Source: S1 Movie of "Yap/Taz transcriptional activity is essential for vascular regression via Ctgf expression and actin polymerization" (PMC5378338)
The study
The authors use living zebrafish embryos to ask what the transcriptional co-activators Yap and Taz do in endothelial cells while the blood vessels of the tail are being formed and remodelled, mainly in the caudal vein plexus (CVP), which has a dorsal part (dCVP) and a ventral part (vCVP).

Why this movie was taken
It follows a Yap/Taz activity reporter over time in an embryo with no drug or morpholino treatment mentioned, Tg(fli1:gal4dbd-hTead2ΔN);(UAS:EGFP);(fli1:Myr-mCherry). Endothelial cells make the Gal4 DNA-binding domain fused to the Yap/Taz-binding part of human Tead2; when Yap/Taz bind it, UAS:EGFP is switched on. Green is EGFP, the reporter output; red is Myr-mCherry, made in endothelial cells from the fli1 promoter. Single panel, confocal time-lapse of the CVP region, from 28.5 to 36 hours post-fertilization. The printed clock runs from 0 to about 7 h 41 min; about 101 distinct frames suggest roughly 4.6 min between images. No scale bar is visible and the scale is not stated.

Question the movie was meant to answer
Is the Yap/Taz reporter active in endothelial cells while the CVP forms, and if so, where and when?

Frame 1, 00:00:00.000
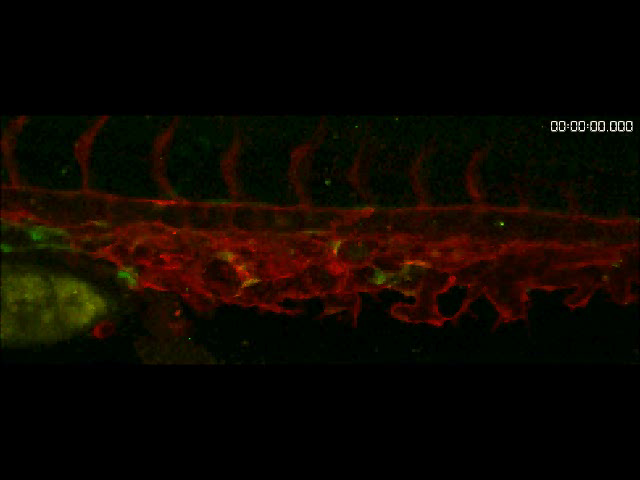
Endothelial cells are building the vein of the zebrafish tail. The dorsal aorta runs along the trunk and sends intersegmental vessels upward between the somites. Beneath it lies the caudal vein plexus, where venous cells sprout ventrally, join into loops and are later remodelled under flow. In other work, BMP signalling drives this ventral sprouting, while Yap and Taz shuttle into the nucleus in response to Hippo kinase activity, cell tension, shape and flow. Here, nuclear Yap/Taz binding to the Gal4-Tead2 fusion switches on EGFP. Because EGFP must be made and mature, and then persists, its brightness lags behind activity and integrates it over hours.

At 28.5 hpf the plexus is partly built. Myr-mCherry outlines a dense dorsal network, while toward the tail tip endothelial cells extend ventral sprouts with fine, filopodia-like processes, and some already enclose an avascular gap, as though neighbouring sprouts are joining. The reporter is already on, but in few cells: scattered cells within the plexus and a group above the end of the yolk extension, with little signal in the aorta or intersegmental vessels. This patchiness could reflect real differences in Yap/Taz activity, or mosaic UAS expression. The yolk's glow is probably autofluorescence.

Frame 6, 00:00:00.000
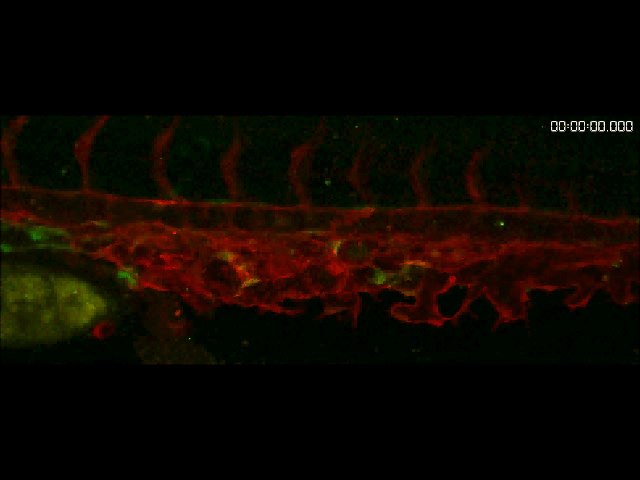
The plexus has not advanced. The clock still reads zero, and the sprouts, the avascular gap and the EGFP-positive cells are all unchanged, so this is the same 28.5 hpf moment held on screen. It therefore says nothing about whether the sprouts are stable or paused, or whether Yap/Taz activity is steady.

As a starting point, the most ventral sprouts toward the tail tip show Myr-mCherry but little EGFP, while several of the brighter reporter cells sit within the plexus or near the base of sprouts. This does not rule out Yap/Taz activity in the leading cells: they may have activated it too recently for EGFP to build up, or mosaic UAS expression may leave them unlabelled. If lag is the reason, EGFP should appear in these cells over the coming hours.

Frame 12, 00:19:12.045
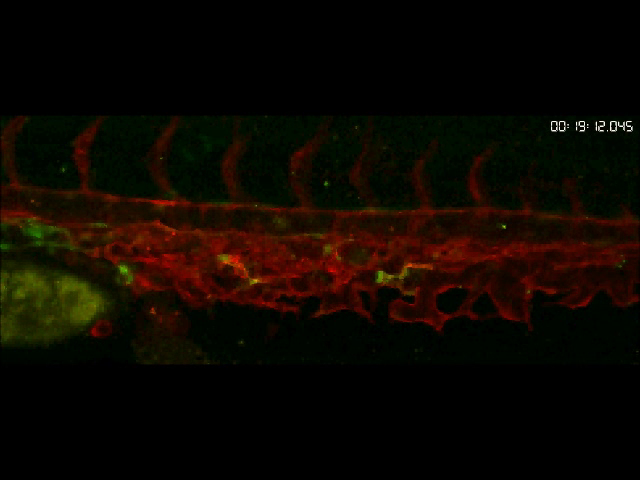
The venous endothelial cells are turning separate ventral sprouts into a network. Within these 19 minutes, neighbouring sprouts toward the tail tip have met below the open space beside the first avascular gap, enclosing a second, roughly triangular gap. Further forward, a thin single sprout has given way to broader, branched strands reaching ventrally. Contact through filopodia, followed by new junctions, probably stabilises these bridges, but membrane-bound Myr-mCherry cannot show whether junctions or a lumen have formed.

The reporter-positive cells are also changing shape. One at the base of the sprouts has become a compact, brighter body with an elongated arm, and another now lies as a narrower band along the rim of a shrinking dark space inside the plexus. EGFP matures slowly, so compaction or a shift in focus probably explains much of this brightening, rather than a new burst of Yap/Taz activity. The leading ventral sprouts still show little EGFP, which the expected lag can still accommodate.

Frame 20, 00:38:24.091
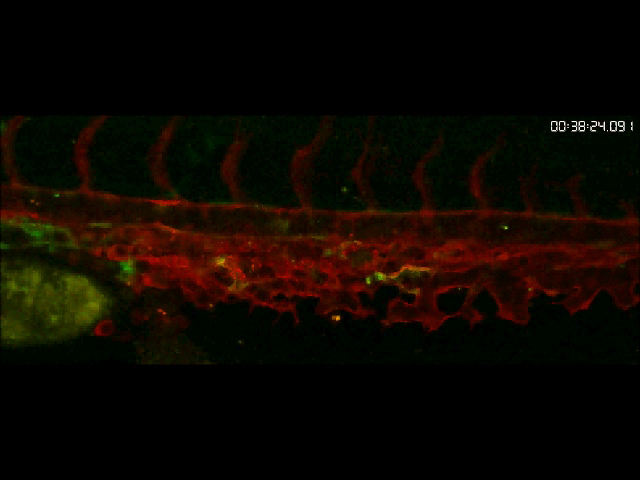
Venous endothelial cells are still reshaping the ventral front, with some tips advancing while others pull back. In the mid-plexus, short pointed processes now extend ventrally, and the irregular gap just above them has become smaller, probably as neighbouring cells spread into it. Closer to the tail tip, a long thin process has given way to a blunter edge. Such extension and retraction fits cells probing for partners. The first avascular gap persists, but the triangular one has opened ventrally again, so the thin bridge that closed it was transient, as expected of a contact not yet stabilised.

The reporter-positive cell at the sprout base is less compact: its bright body looks divided into two spots, and EGFP is clearer along its arm. The cell may be elongating, since EGFP already made can spread through the cytoplasm without new Yap/Taz activity. The cell beside the dark space now has a broader, dimmer lower end. The leading sprouts still lack clear EGFP; the isolated speck below them, bright in both channels, is not convincing reporter activity.

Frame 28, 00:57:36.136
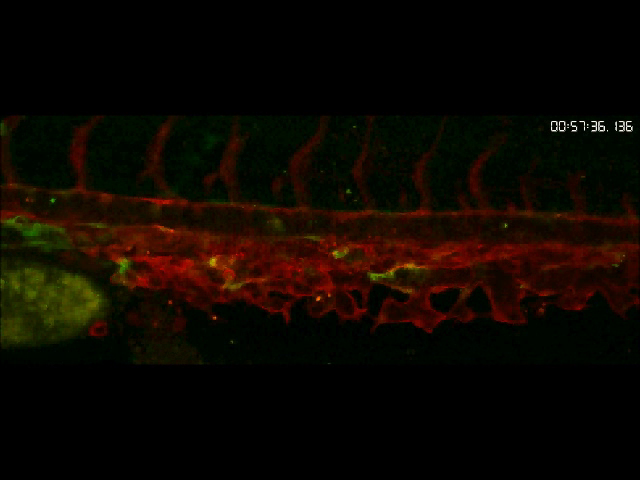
Venous endothelial cells have extended the mid-plexus front ventrally. Where short pointed processes stood 19 minutes ago, broader sprouts now reach down and bend around small gaps, as though neighbours are about to join. Next to them, a sprout below the brightest reporter cell sends out a new ventral process, while the spaces above it look more continuous, so advance and local withdrawal still go together. Toward the tail tip, only a thin strand now separates the two avascular gaps, and a faint bridge again closes the triangular one ventrally.

That reporter cell's two bright spots are now one continuous band, supporting elongation rather than division. Dim EGFP between its upper and lower arms may be its flattened cytoplasm spread along a vessel wall, or a second cell behind it. EGFP is also more compact and brighter in a dorsal plexus cell, and faint specks appear near the tail tip; movement into focus could explain both. A faint EGFP patch is also visible in the aorta.

The leading sprouts remain largely EGFP-poor. The two-channel speck has apparently moved, favouring a mobile autofluorescent cell. New stubs beside several intersegmental vessels may be branches, or opposite-side vessels revealed by a slight tilt.

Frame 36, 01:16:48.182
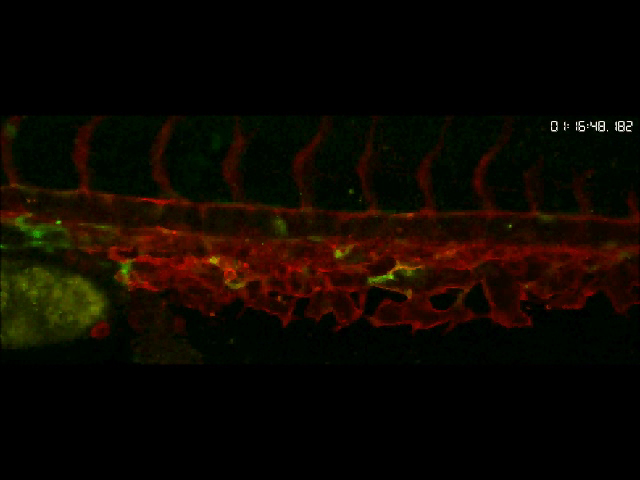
Venous endothelial cells are widening ventral sprouts and opening spaces behind them. In the mid-plexus, the curved tips have become a broad, branched sprout reaching further ventrally. Under the brightest reporter cell, the gap has lengthened, and another space has opened above that cell, which now stretches between them like a strut. The cells are probably being drawn into strands around avascular gaps, although a space above the cell could instead be a lumen. Toward the tail tip, the dividing strand is thicker and the triangular gap stays closed ventrally.

Faint EGFP is now clearer along that strand and another just below the reporter cell, a first hint of reporter output in the ventral network. It fits delayed EGFP accumulation, but also a change in focus. The patch in the aorta has brightened since the start while the wall beside it has not, so accumulation in one cell is likelier there, and a second patch has appeared on the aortic roof beside a tail-ward intersegmental vessel. Most leading tips remain EGFP-poor.

The stubs beside the intersegmental vessels have vanished, favouring tilt over branching. The shortest of these vessels, nearest the tail tip, are lengthening dorsally.

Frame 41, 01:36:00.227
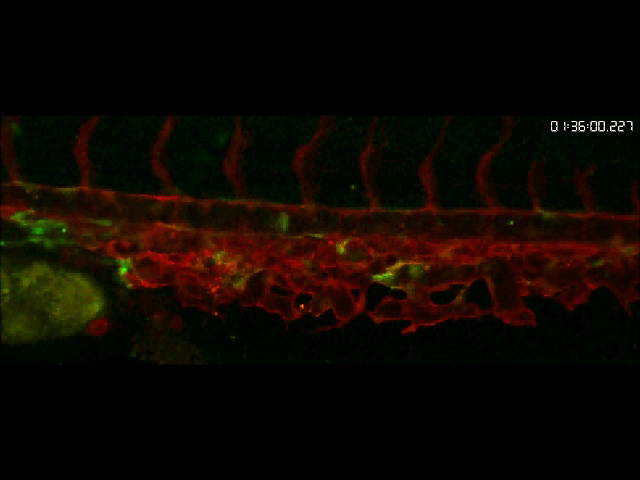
Venous endothelial cells are joining mid-plexus sprouts into loops. The broad branched sprout there now appears linked to its neighbours by thin ventral strands around several small avascular gaps, with a bright two-channel speck in one of them. Nearby, the long gap under the brightest reporter cell has shortened, and pointed processes extend from the ventral edge on either side of it. The triangular gap toward the tail tip remains closed, with a thicker ventral bridge and a slightly larger opening, so its rim is strengthening while the space it encloses grows.

Further forward, the rounded Myr-mCherry ring beside an EGFP-positive crescent has gone, leaving scattered membrane spots, while EGFP there is broader and patchier. That cell may have flattened, moved or fragmented; a focus change is also possible.

The brightest reporter cell is less strut-like, and a second EGFP patch stands out on its tail-ward side, either a spread part of the same cell or a neighbour. EGFP in and around it has nearly doubled since the start, so reporter protein is accumulating as well as being redistributed. Faint EGFP persists along the strand between the two tail-ward gaps, making real ventral reporter output likelier than a focus artefact, but most leading tips still lack it.

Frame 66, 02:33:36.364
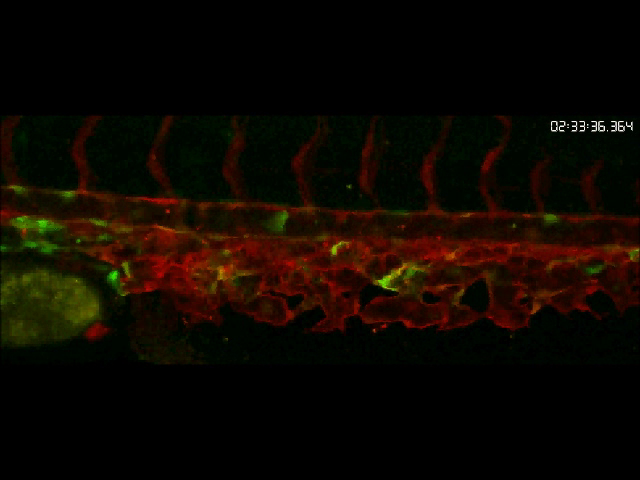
Venous endothelial cells are consolidating sprouts into a more continuous ventral network. The pointed process below the brightest reporter cell has withdrawn, and a broader band now runs along the ventral edge. The first avascular gap has shrunk by more than half, while the triangular gap has stayed closed ventrally and grown, so that closure now looks stable. Closer to the tail tip, two sprouts reach around another space that is still open ventrally. Neighbouring cells probably fuse contacts and spread, but lumens and flow cannot be seen here.

The aortic patch has persisted for over an hour and is now broader and brighter, confirming a reporter-positive cell in or against the aortic wall. EGFP is also clearer in a tail-ward plexus cell, consistent with gradual accumulation. Beside the yolk extension, the EGFP-positive group has resolved into a compact body and a narrower band richer in Myr-mCherry, probably two cells. Further forward, a rounded, EGFP-containing cell appeared and then lost its ring-like outline; rounding for division is possible, but no daughters can be resolved.

Average EGFP in the ventral part of the plexus rose by nearly half over this hour but is still only about half the dorsal level. The ventral edge remains mostly EGFP-poor, which lag, low Yap/Taz activity or mosaic expression could each explain.

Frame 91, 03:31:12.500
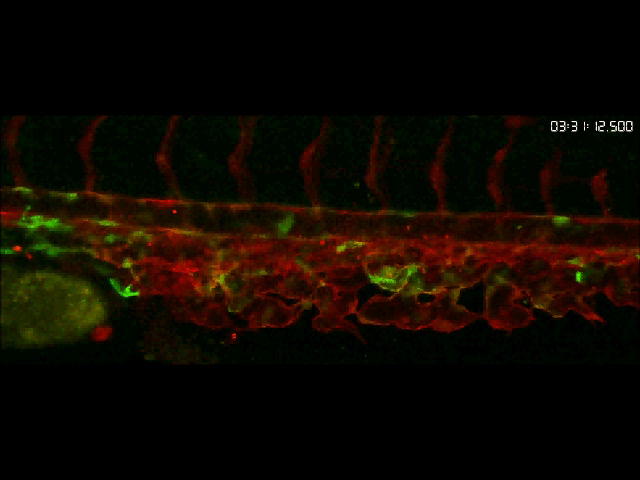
Venous endothelial cells are turning the strand-like ventral network into broader, rounder channels. Mid-plexus gaps have narrowed to slits, the large triangular gap is smaller, and the ventral segments bulge with smoother Myr-mCherry outlines around dim interiors. Cell spreading and lumen opening could both produce this, but lumens and flow remain unproven. The front still advances a little toward the yolk extension but has nearly stopped toward the tail tip. Fine pointed processes still leave the ventral edge, so probing continues, and the open space near the tail tip has not been enclosed.

Reporter-positive cells are reshaping too. Beside the yolk extension, the compact EGFP body gained a second bright spot below it, then the two joined into a branched band along the ventral margin, favouring elongation or migration over division. The narrower band above stays separate from it. The brightest reporter cell passed through a stage with two distinct EGFP bodies, one rounded, and now curves beneath a rounded space, so it may be two neighbouring cells flattening along a vessel wall.

The aortic cell stays EGFP-positive. EGFP across the ventral network has risen by roughly another two-fifths, so Yap/Taz output there is probably late rather than absent, although it is still weaker than dorsally.

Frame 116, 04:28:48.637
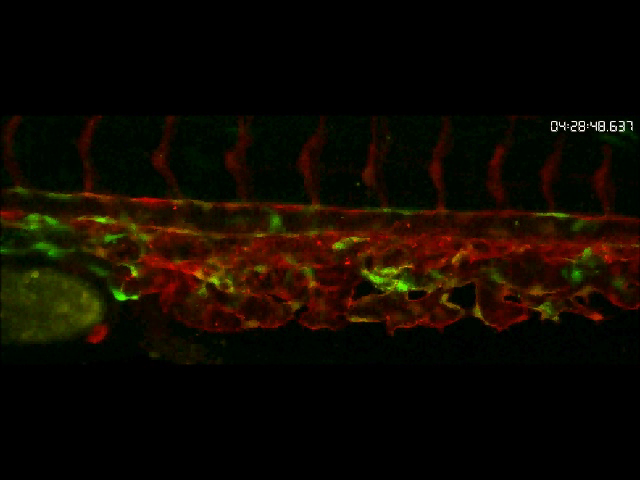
Ventral plexus endothelial cells now show convincing reporter output. EGFP that was faint on both sides of the triangular gap has built up over the hour into a bent band on one side and a bright foot reaching the ventral edge on the other, and a branched ventral cell closer to the tail tip has also become positive. The steady rise favours delayed EGFP accumulation after Yap/Taz activation, although cytoplasm compacted along a narrow rim could add brightness. Much of the ventral edge remains EGFP-poor.

The plexus is now being refined rather than extended: the ventral front has stopped advancing, the long mid-plexus process has withdrawn, some slits there have narrowed, and the triangular gap is smaller but persists. Toward the tail tip, strands again outline gaps.

The tail-ward reporter cell has spread from a compact body into a broader patch, while one in the aortic roof has flattened into a thin band, probably along the wall. The brightest reporter-positive body has lost its curve around the rounded space, so that flattening was not lasting. Beside the yolk extension, the upper and lower EGFP-positive bodies remain apart, with Myr-mCherry-rich membrane between them, which favours two cells.

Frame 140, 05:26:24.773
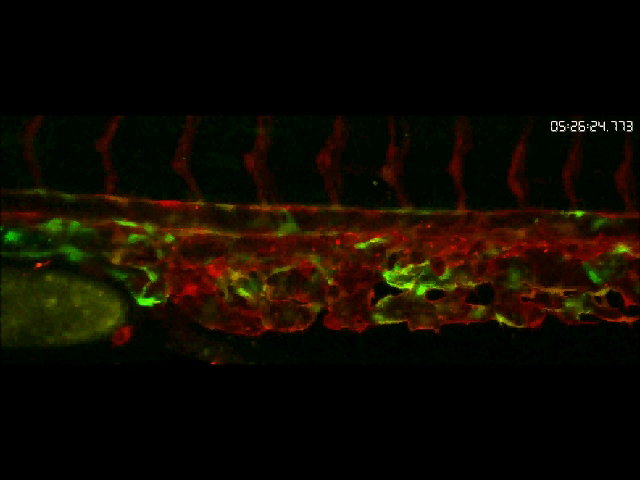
Ventral endothelial cells are smoothing the plexus into channels while more of them show reporter output. Below the brightest reporter-positive body, a ventral segment that had EGFP along only part of its rim now carries it broadly along the head-ward end and floor. The foot beside the triangular gap also stays positive, so ventral EGFP has now lasted about an hour. Average ventral EGFP has roughly caught up with the dorsal plexus, though the comparison depends on where the boundary is drawn. This strengthens the case for Yap/Taz activity in the vCVP, with delayed accumulation, although the signal is still patchy.

The triangular gap has become smaller and rounder, most mid-plexus slits have closed and pointed ventral processes are blunter. Spreading cells and widening lumens could both cause this.

At the yolk extension, EGFP now bridges the upper body and a ventral one flattened along the margin. The two were clearly apart an hour ago, so contact between two cells is likelier than one stretched cell. The aortic cell now sits on the vessel floor with a thin process pointing to the roof. The tail-ward reporter cell has narrowed from a patch into an oblique band. The displacement shared by all vessels is embryo or stage drift, not migration.

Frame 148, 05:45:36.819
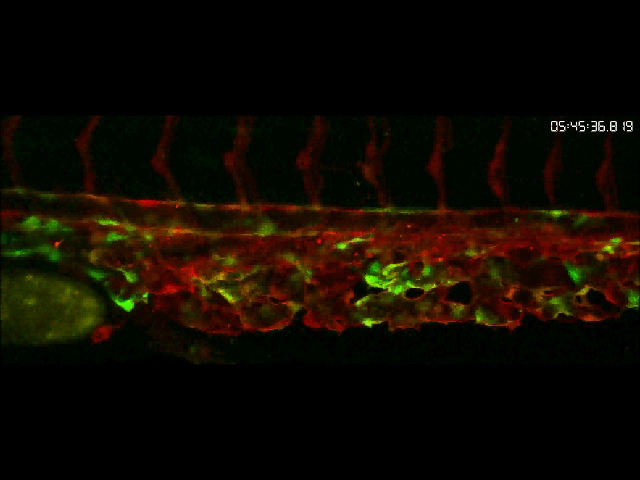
Ventral endothelial cells are still rearranging within a network that is mostly in place, and their reporter output persists as they change shape. Beside the yolk extension, the flat EGFP-positive band has become a ventrally pointed body with arms cupped around a small dim space, while the upper body has drawn into a teardrop and the link between them is lost. This supports two touching cells that have separated, although a very thin connection could be undetectable.

The brightest reporter-positive body in the plexus is more compact. Along the ventral margin, one EGFP band has gathered into a spot and another, closer to the tail tip, has broadened into a patch, probably mostly redistributing existing EGFP. The aortic cell's EGFP has also retracted toward the vessel floor.

The triangular gap has changed outline but not size, so its narrowing has paused rather than reversed; cells on its rim may be shifting position without spreading further into it. The EGFP newly visible at the tail-ward edge probably reflects continued drift.

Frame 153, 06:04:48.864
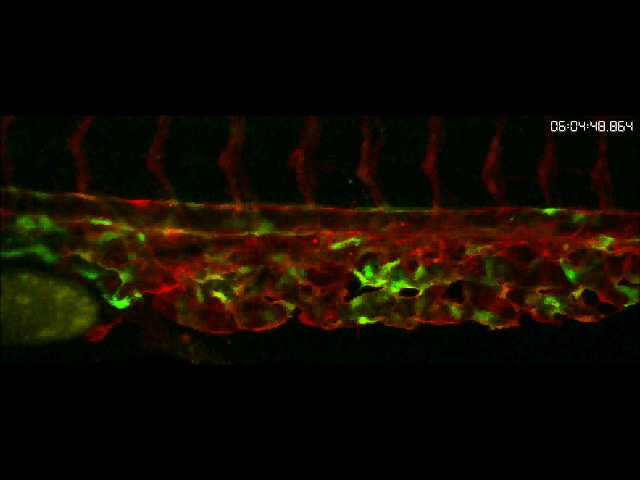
Endothelial cells beside the yolk extension are fitting themselves around rounded spaces. The upper reporter-positive cell now has a concave edge around a dim space, and a thin strand runs from it toward the lower EGFP-positive body, which has flattened from a point into a cup with short upward processes. The cells are probably wrapping a vessel lumen or an intervascular space. The link's return shows how readily it falls below detection, so one stretched cell cannot be excluded, but the long earlier separation still favours two that touch and part. Just ventrally, a Myr-mCherry-positive, EGFP-negative cell has sent a process toward the lower body.

The brightest reporter-positive body in the plexus has changed from a compact patch into a branched one with pointed arms, so its compaction was temporary. The ventral EGFP spot and the tail-ward patch persist, supporting sustained vCVP output, although stable EGFP cannot show that Yap/Taz are still active now. The ventral margin is smoother and more scalloped, consistent with widening channels, while the triangular gap has lost about a third of its area, so cells on its rim are again spreading inward.

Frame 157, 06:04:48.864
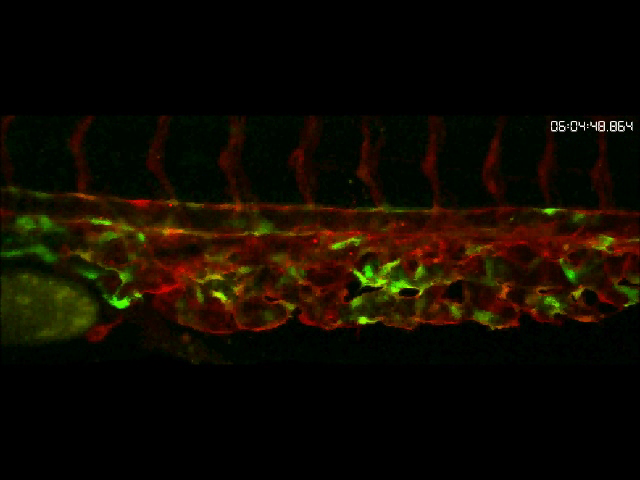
The endothelial cells have not moved on: the clock still reads 06:04:48 and every sprout, gap and EGFP-positive cell is unchanged, so this is the same moment held on screen. It says nothing about whether the plexus or its reporter output has stabilised.

The held view does show where output has accumulated by about 34.5 hpf. EGFP-positive cells lie in the dorsal and ventral plexus and in the aortic wall, whereas the intersegmental vessels carry Myr-mCherry with little or no EGFP. Because fli1 drives both the membrane marker and the Gal4-Tead2 fusion, those vessels probably make the fusion too, so their lack of EGFP could mean low Yap/Taz activity, although UAS silencing remains possible. In the mid-plexus, a rounded ventral segment has a smooth Myr-mCherry rim and a faint EGFP patch within its outline, probably a reporter-positive cell flattened on its near or far wall.

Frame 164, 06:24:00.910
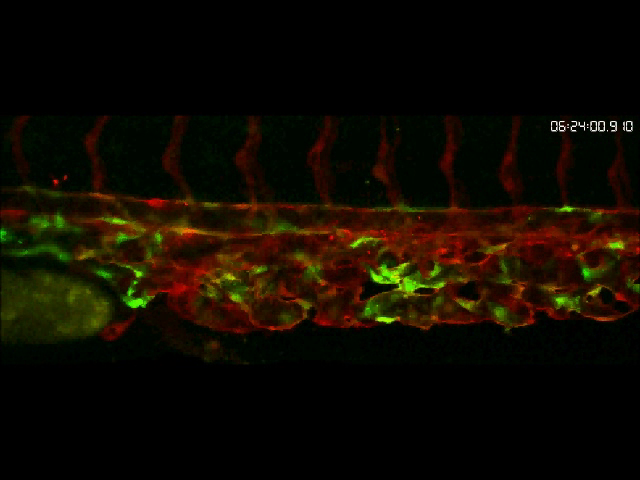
Reporter-positive endothelial cells are spreading along the walls of the spaces they border. Beside the yolk extension, the barely visible strand between the upper and lower bodies is now a thicker, beaded EGFP-positive bridge. Cytoplasm flowing into the link of a single stretched cell would explain this, but so would two cells extending toward each other, and no boundary is resolved.

The brightest reporter-positive body has exchanged pointed arms for broader, curved lobes. Below it, one of two neighbouring gaps, the remnant of the first avascular gap, has narrowed to a slit, and the ventral segment has a more domed outline with EGFP spread across it, probably as its wall cells flatten and bulge outward. The triangular gap has kept its size, while one toward the tail tip persists with a rounder rim. In the tail-ward dorsal plexus, an EGFP-positive cell has been drawn into a short oblique strand.

Further forward, distinct EGFP bands have become a dimmer, mottled patch. Cell thinning or a focus change fits better than rapid Yap/Taz shutdown, because EGFP is long-lived.

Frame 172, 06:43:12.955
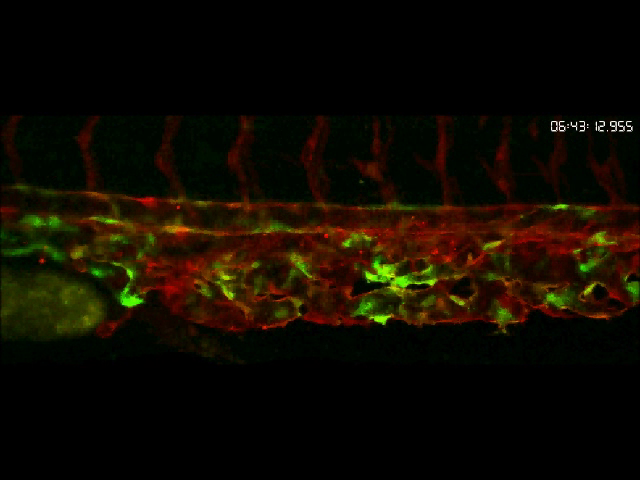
Reporter-positive endothelial cells are redistributing their cytoplasm along vessel walls and sending out processes in a plexus whose layout is nearly unchanged. The brightest reporter-positive body has raised a blunt arm dorsally and kept a thin one along the roof of the slit beneath it. On the ventral margin below, an EGFP band has gathered into a thicker, ventrally pointed body, and toward the tail tip another EGFP-positive cell now shows a clearer downward process. Cells with reporter output may therefore still be probing ventrally, so it is not confined to settled walls.

Beside the yolk extension, the beaded bridge is now a smoother hook into a compact lower body, although it is still far dimmer than either end, so one cell with a thin neck and two closely touching cells both fit.

Further forward, distinct EGFP bands have re-emerged from the mottled patch, strengthening the case against Yap/Taz shutdown there. The triangular gap is unchanged in size. Side processes reappear on several intersegmental vessels at once, again fitting tilt revealing opposite-side vessels, though branching remains possible.

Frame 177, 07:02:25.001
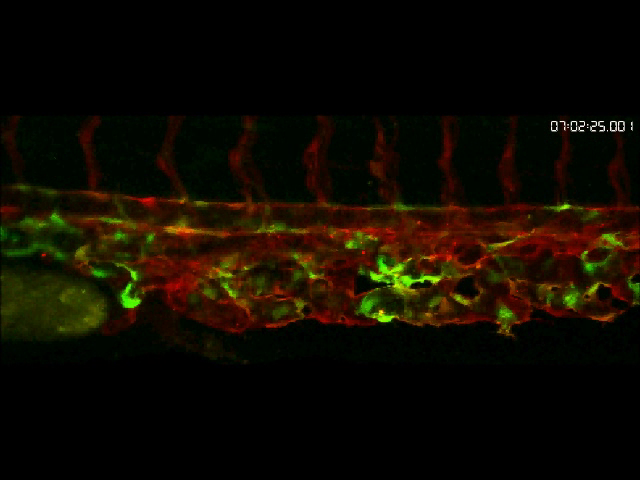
Plexus endothelial cells are shaping themselves around rounded spaces, in both the dorsal and ventral parts. Above the triangular gap, a smooth Myr-mCherry rim now surrounds a dim, round space where membrane signal was diffuse 19 minutes ago. Toward the tail tip, a reporter-positive cell has changed from an irregular patch into a curved band around a similar space, and in the dorsal plexus an EGFP-positive strand has lengthened obliquely toward the aorta. Widening channels would explain the rounded spaces, although sharper outlines elsewhere suggest that a focus change contributes, and flow is still not visible.

The brightest reporter-positive body has split its broad dorsal part into two diverging arms and thickened the one roofing the slit. Beneath it, EGFP now follows the curved end and floor of the ventral segment, supporting a cell flattened along its wall.

Further tail-ward, the EGFP-positive ventral process has lengthened into a small forked foot beyond the margin, strengthening the case that cells with reporter output still probe ventrally. Most intersegmental side processes have faded again, further favouring tilt over branching. A thin strand now crosses the aorta from an intersegmental root to the EGFP-positive cell on its floor. Elsewhere, venous sprouts reach these vessels from about 30 to 32 hpf (PMC6737902), so it may be one, or an opposite-side vessel.

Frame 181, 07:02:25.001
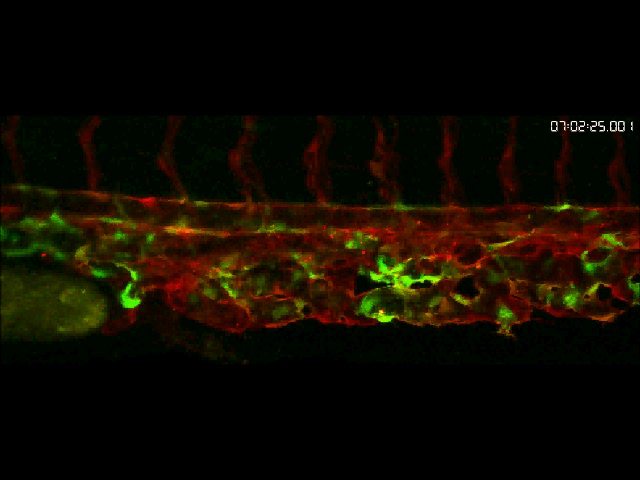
The endothelial cells have not moved on: the clock still reads 07:02:25 and every vessel and EGFP-positive cell is unchanged, so this is the same moment held on screen and says nothing about whether the plexus has stabilised.

The held view does sharpen two points at about 35.5 hpf. Beside the yolk extension, a narrow neck joins the upper arm of the hook to its bright lower body, with EGFP only about a quarter as bright as at either end and little changed from 19 minutes ago. It could be a boundary between two touching cells or a thin part of one, and I would leave both open.

The aorta, which had little signal at the start, now carries EGFP at several separate places along its roof and floor. Reporter output has therefore probably built up in several aortic wall cells, although some floor signal could come from adjoining dorsal plexus cells.

